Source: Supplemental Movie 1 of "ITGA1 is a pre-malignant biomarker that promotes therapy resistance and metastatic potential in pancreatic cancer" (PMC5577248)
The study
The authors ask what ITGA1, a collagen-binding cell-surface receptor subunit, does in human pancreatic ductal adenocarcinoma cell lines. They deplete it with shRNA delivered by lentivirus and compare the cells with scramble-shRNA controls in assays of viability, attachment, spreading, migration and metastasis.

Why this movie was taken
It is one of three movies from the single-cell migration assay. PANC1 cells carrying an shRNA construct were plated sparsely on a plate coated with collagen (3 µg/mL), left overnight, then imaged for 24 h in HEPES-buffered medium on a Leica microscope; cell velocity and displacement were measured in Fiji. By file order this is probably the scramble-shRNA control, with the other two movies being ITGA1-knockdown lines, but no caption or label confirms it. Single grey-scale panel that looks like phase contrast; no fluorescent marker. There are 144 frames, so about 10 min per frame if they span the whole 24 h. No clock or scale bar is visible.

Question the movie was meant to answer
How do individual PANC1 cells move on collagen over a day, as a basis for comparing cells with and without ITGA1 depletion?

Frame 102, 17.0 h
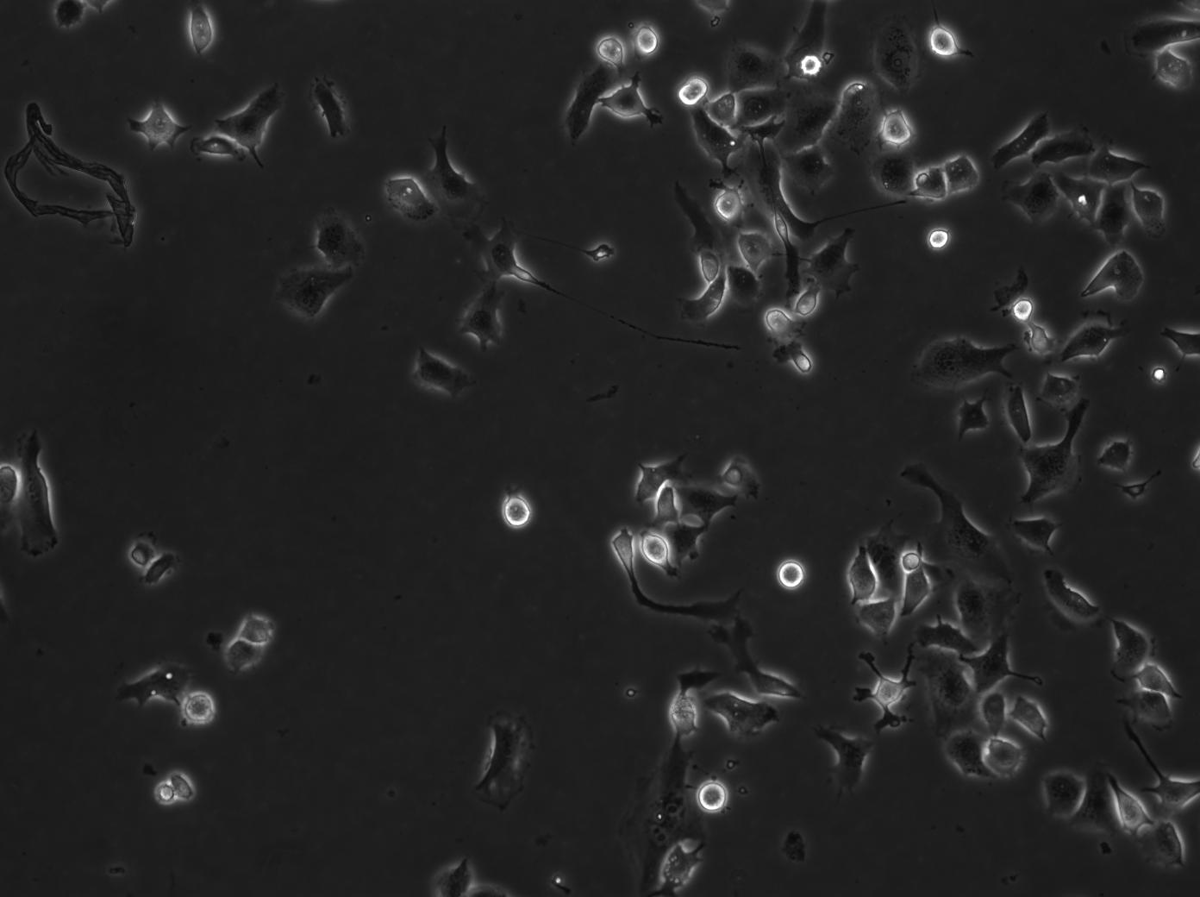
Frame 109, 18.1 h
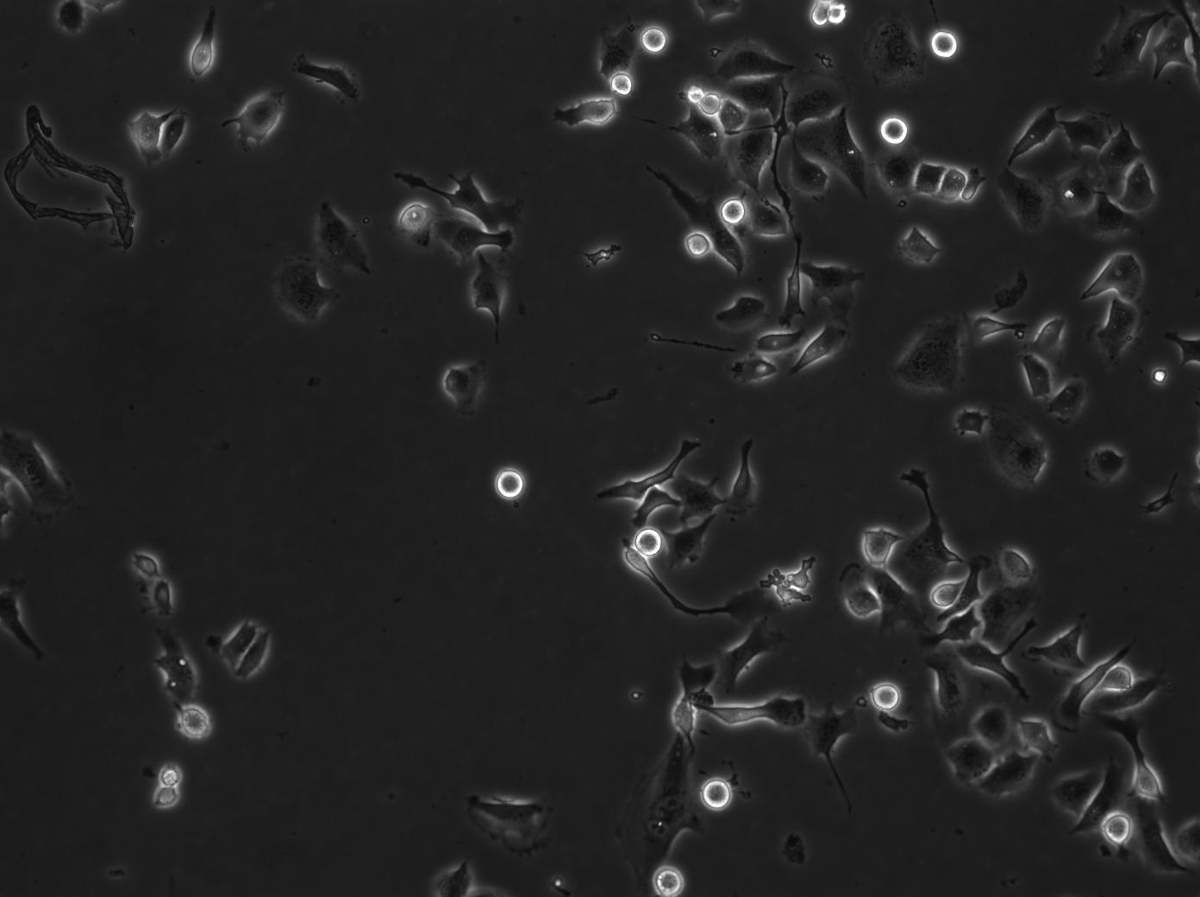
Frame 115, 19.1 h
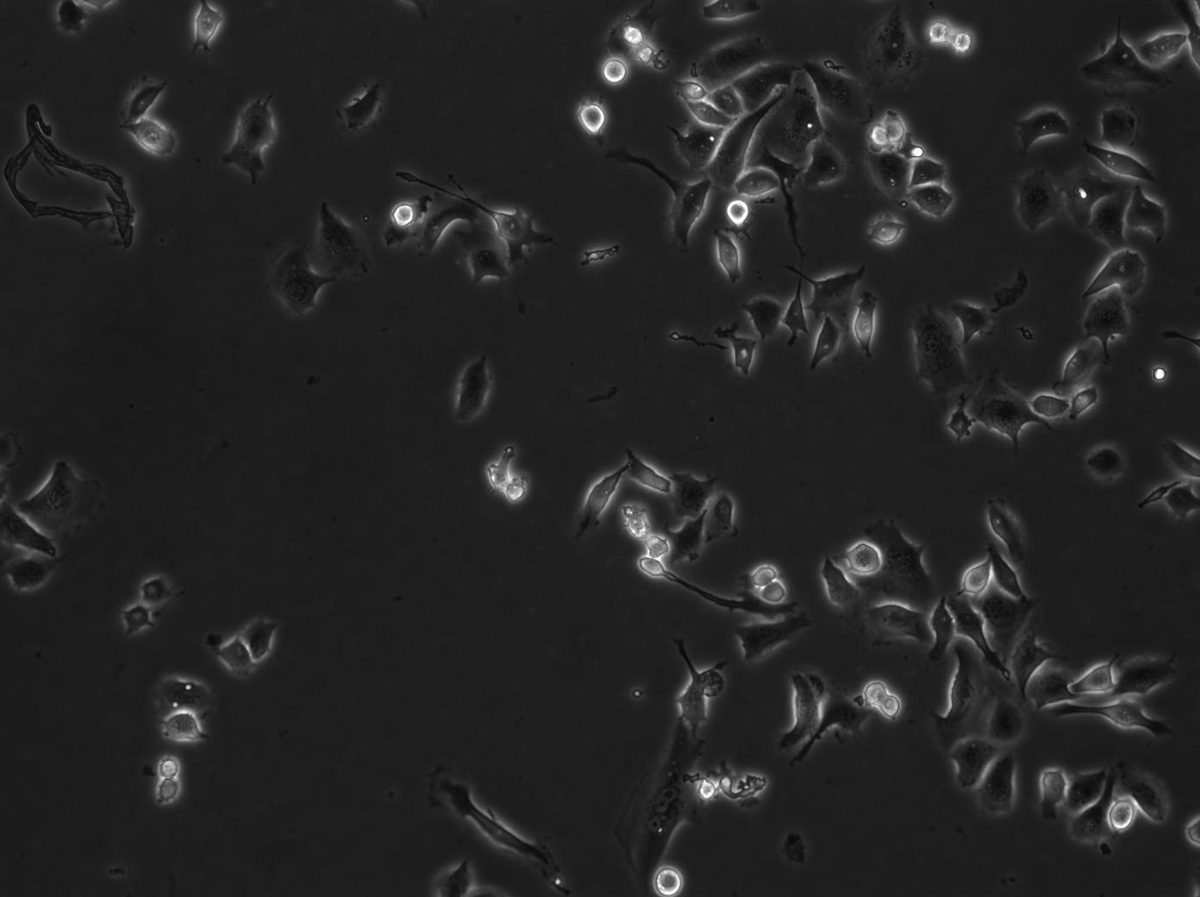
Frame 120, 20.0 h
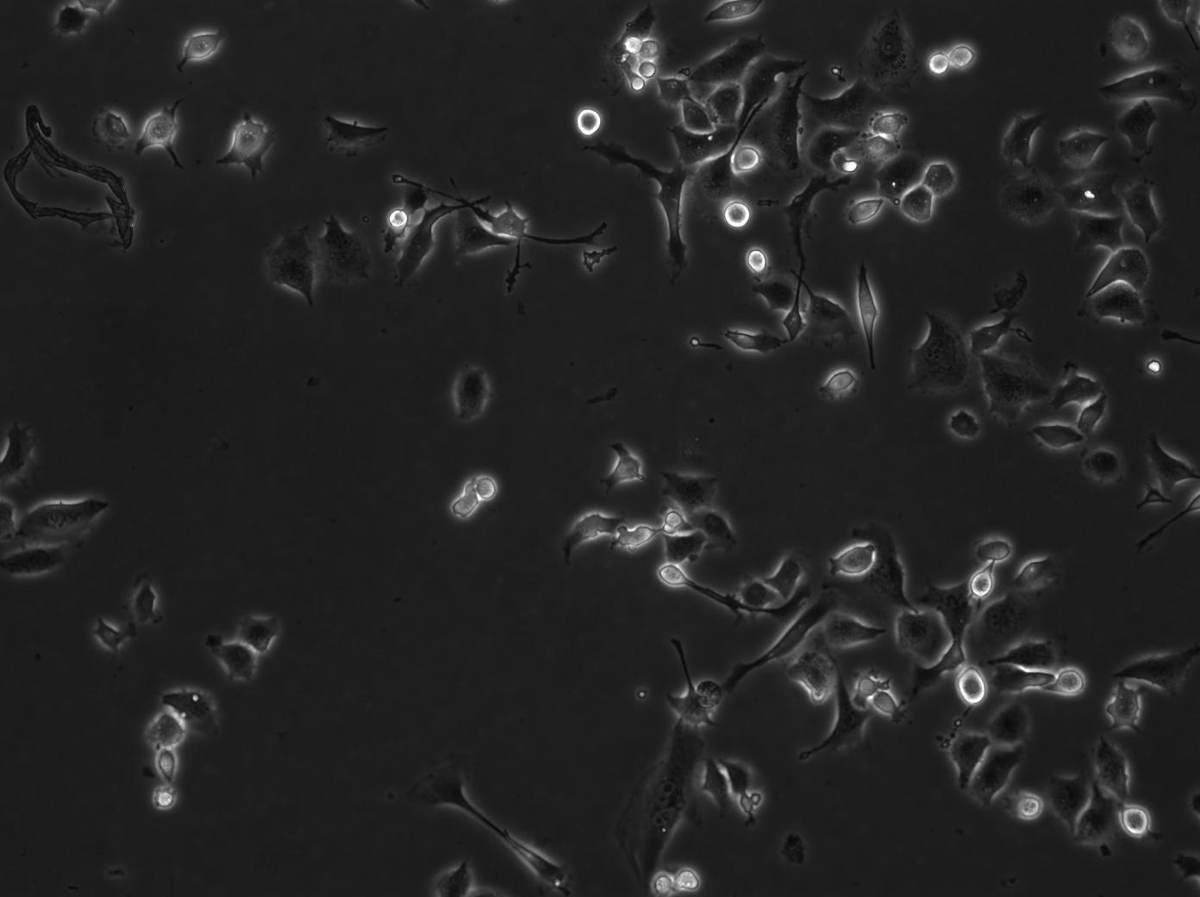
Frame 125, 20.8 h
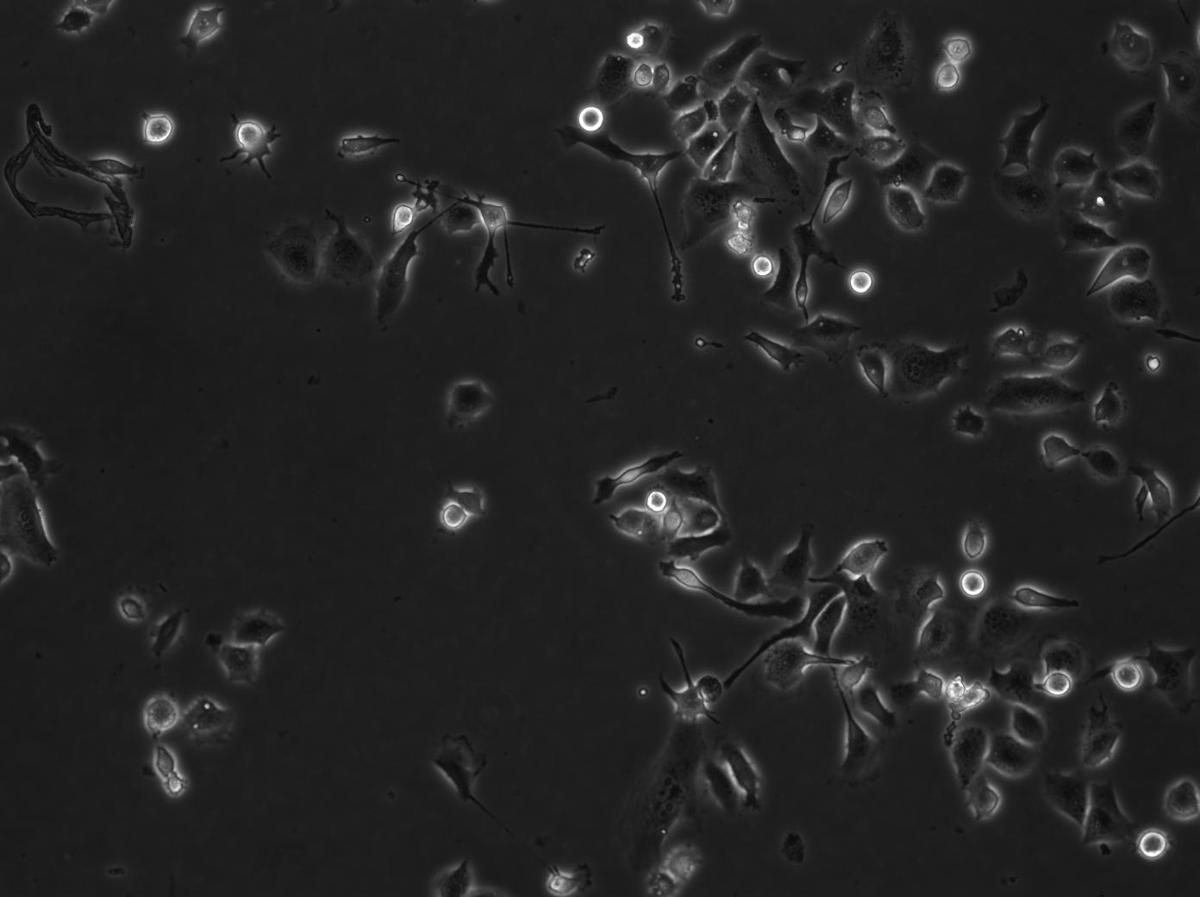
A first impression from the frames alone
Distant round cells begin dividing within about the same ten minutes, after very different waits. The frames show all four smooth and single at 18.5 h and either split or burst by 19.1 h; the notes place all four changes between 19.0 and 19.1 h. The central ball had been round since about 15 h and the upper one since about 15.6 h, so their waits were hours long and their exits close together. A similar cluster occurs at 7.0-7.7 h, when cells that rounded at 3.4, 5.9 and about 6.2 h all divide, and perhaps at 10.1-11.1 h. Inference: a shared environmental change (temperature, pH in HEPES medium, illumination) could be holding cells in mitosis and then releasing them, or the clustering may be chance. Cells this far apart are unlikely to coordinate by contact.

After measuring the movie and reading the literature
Four cells split together, probably by chance
Four cancer cells in different parts of one field split within the same ten minutes, but among 38 counted divisions this happened only once, half of the round cells present did not join in, and chance is the most likely explanation.

The cause cannot be tested here: there is no temperature, pH or lamp record and no DNA marker. What can be tested is the timing.

Four of four round PANC1 cells in separate places are single in frame 114 and split or blebbing in frame 115, and all four yield two living bodies. Brightness, sharpness and frame-to-frame change are ordinary, so this is not a refocus or a skipped frame. One cell was already oval in frame 114, so the events share a sampling interval rather than an instant.

The very different waits are only partly supported. With a shape test, three of the four wait 7-18 frames at every setting. The central cell waits 8 or 28 frames, depending on how strictly roundness is defined: it is nearly round from about frame 88, ovoid with tails at 105-106, and becomes a uniform bright sphere at 108. Brightness alone gives 23. Interphase cells losing adhesion can also round up, but I cannot show that this one was in interphase. Across 31 uncensored cells the median is 9-11 frames, with 2-6 cells at 18 or more.

I counted 38 exits in the movie. One of 143 intervals holds four. Somewhere in the movie this occurs in 2.0% of uniform simulations, 3-5% density-matched and 2-3% when rounding times are kept. That is nominally unusual and counts against pure chance, but the event was picked by eye from many possible patterns. Scoring first elongation leaves a maximum of three (P=0.30), windows of 2-9 frames are not significant, and three or four of the seven or eight spheres at risk did nothing. Bins of 30-60 min remain mildly overdispersed after density matching (P 0.02-0.04), so slight synchrony is possible. Simulated repeated pulses would have been detected; a single pulse would not be excluded.

Neither of the two other movies has the burst (0 of 2), but they have only 8 and 14 scored events and may not have been filmed at the same time.

The passages, Figs 2 and 3 and all supplementary legends contain no division timing. Testing divisions against Poisson statistics, with partial synchrony found, is published. I conclude: a real four-cell coincidence in one movie, most likely chance (about 80%); hold and release is unsupported (about 5%).

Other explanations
1. Shared environmental hold and release, about 5%. For: 4 exits in one interval; A's long wait under looser definitions (28 frames); sealed HEPES wells. Against: only 4 of 7-8 spheres respond; no visible image disturbance; only one such frame, whereas a simulated world with three pulses of four gave about 3 and never 1 or fewer in 1000 runs. That control excludes repeated strong pulses, not one pulse.
2. Weak partial synchrony of division over 30-60 min, about 13%. For: overdispersion; at the strict shape setting the four waits are all 7-13 frames. Against: nominal P 0.02-0.04 after density matching, several bins tried, one movie, weaker with elongation scoring (uniform P 0.03-0.10).
3. Imaging or file artefact, about 1%: image differences, sharpness and background continuous.
4. Death rather than division, under 1%: blebbing is violent, but 4 of 4 give two living bodies.
5. Contact coordination, about 1%: A and B are 152 px apart, but C and D are 278-661 px away.

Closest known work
PMC4964947 (opened; Summers et al. 2015), nearest: division events of rounding A549 and BEAS-2B cells in time-lapse tested against non-homogeneous Poisson statistics, with partial temporal synchrony in BEAS-2B. Same: question and approach. Differs: cell line, longer recording, synchrony over many hours. Left as new: only a single four-cell coincidence in PANC1, which is not a finding.
PMC10165398 (opened): de-adhering interphase HeLa cells round in a way superficially like mitosis; there forced by Accutase. Makes cautious staging of A reasonable but does not show A was in interphase.
PMC3180452 (opened): HeLa median mitosis 52 min; different marker and cell, shorter than the waits here.
PMC10620154 (opened): high light prolongs mitosis in RPE1; fluorescence light, no synchronous release in passages read.
PMC4660434 (opened): yeast impedance, not relevant.

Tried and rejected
My earlier conclusion that the long waits were simply misread was too strong: a shape criterion run on all 38 cells confirms short waits for 3 of 4 but leaves A at 8 or 28 frames depending on threshold. Three of the 38 cells gave no shape-based wait at the middle setting. Brightness-only waits support the first reader. The automatic track for A started on a neighbour at f73 and was not used. The first ring detector was too slow, replaced in a check. Simultaneity: Movies 2 and 3 correlate (background r=0.69, x jitter r=0.61); Movie 1 does not in background (r=-0.14, -0.11) and only weakly in x jitter (r=0.16, P=0.053; r=0.21, P=0.013), so undecided. Literature searches: checks.

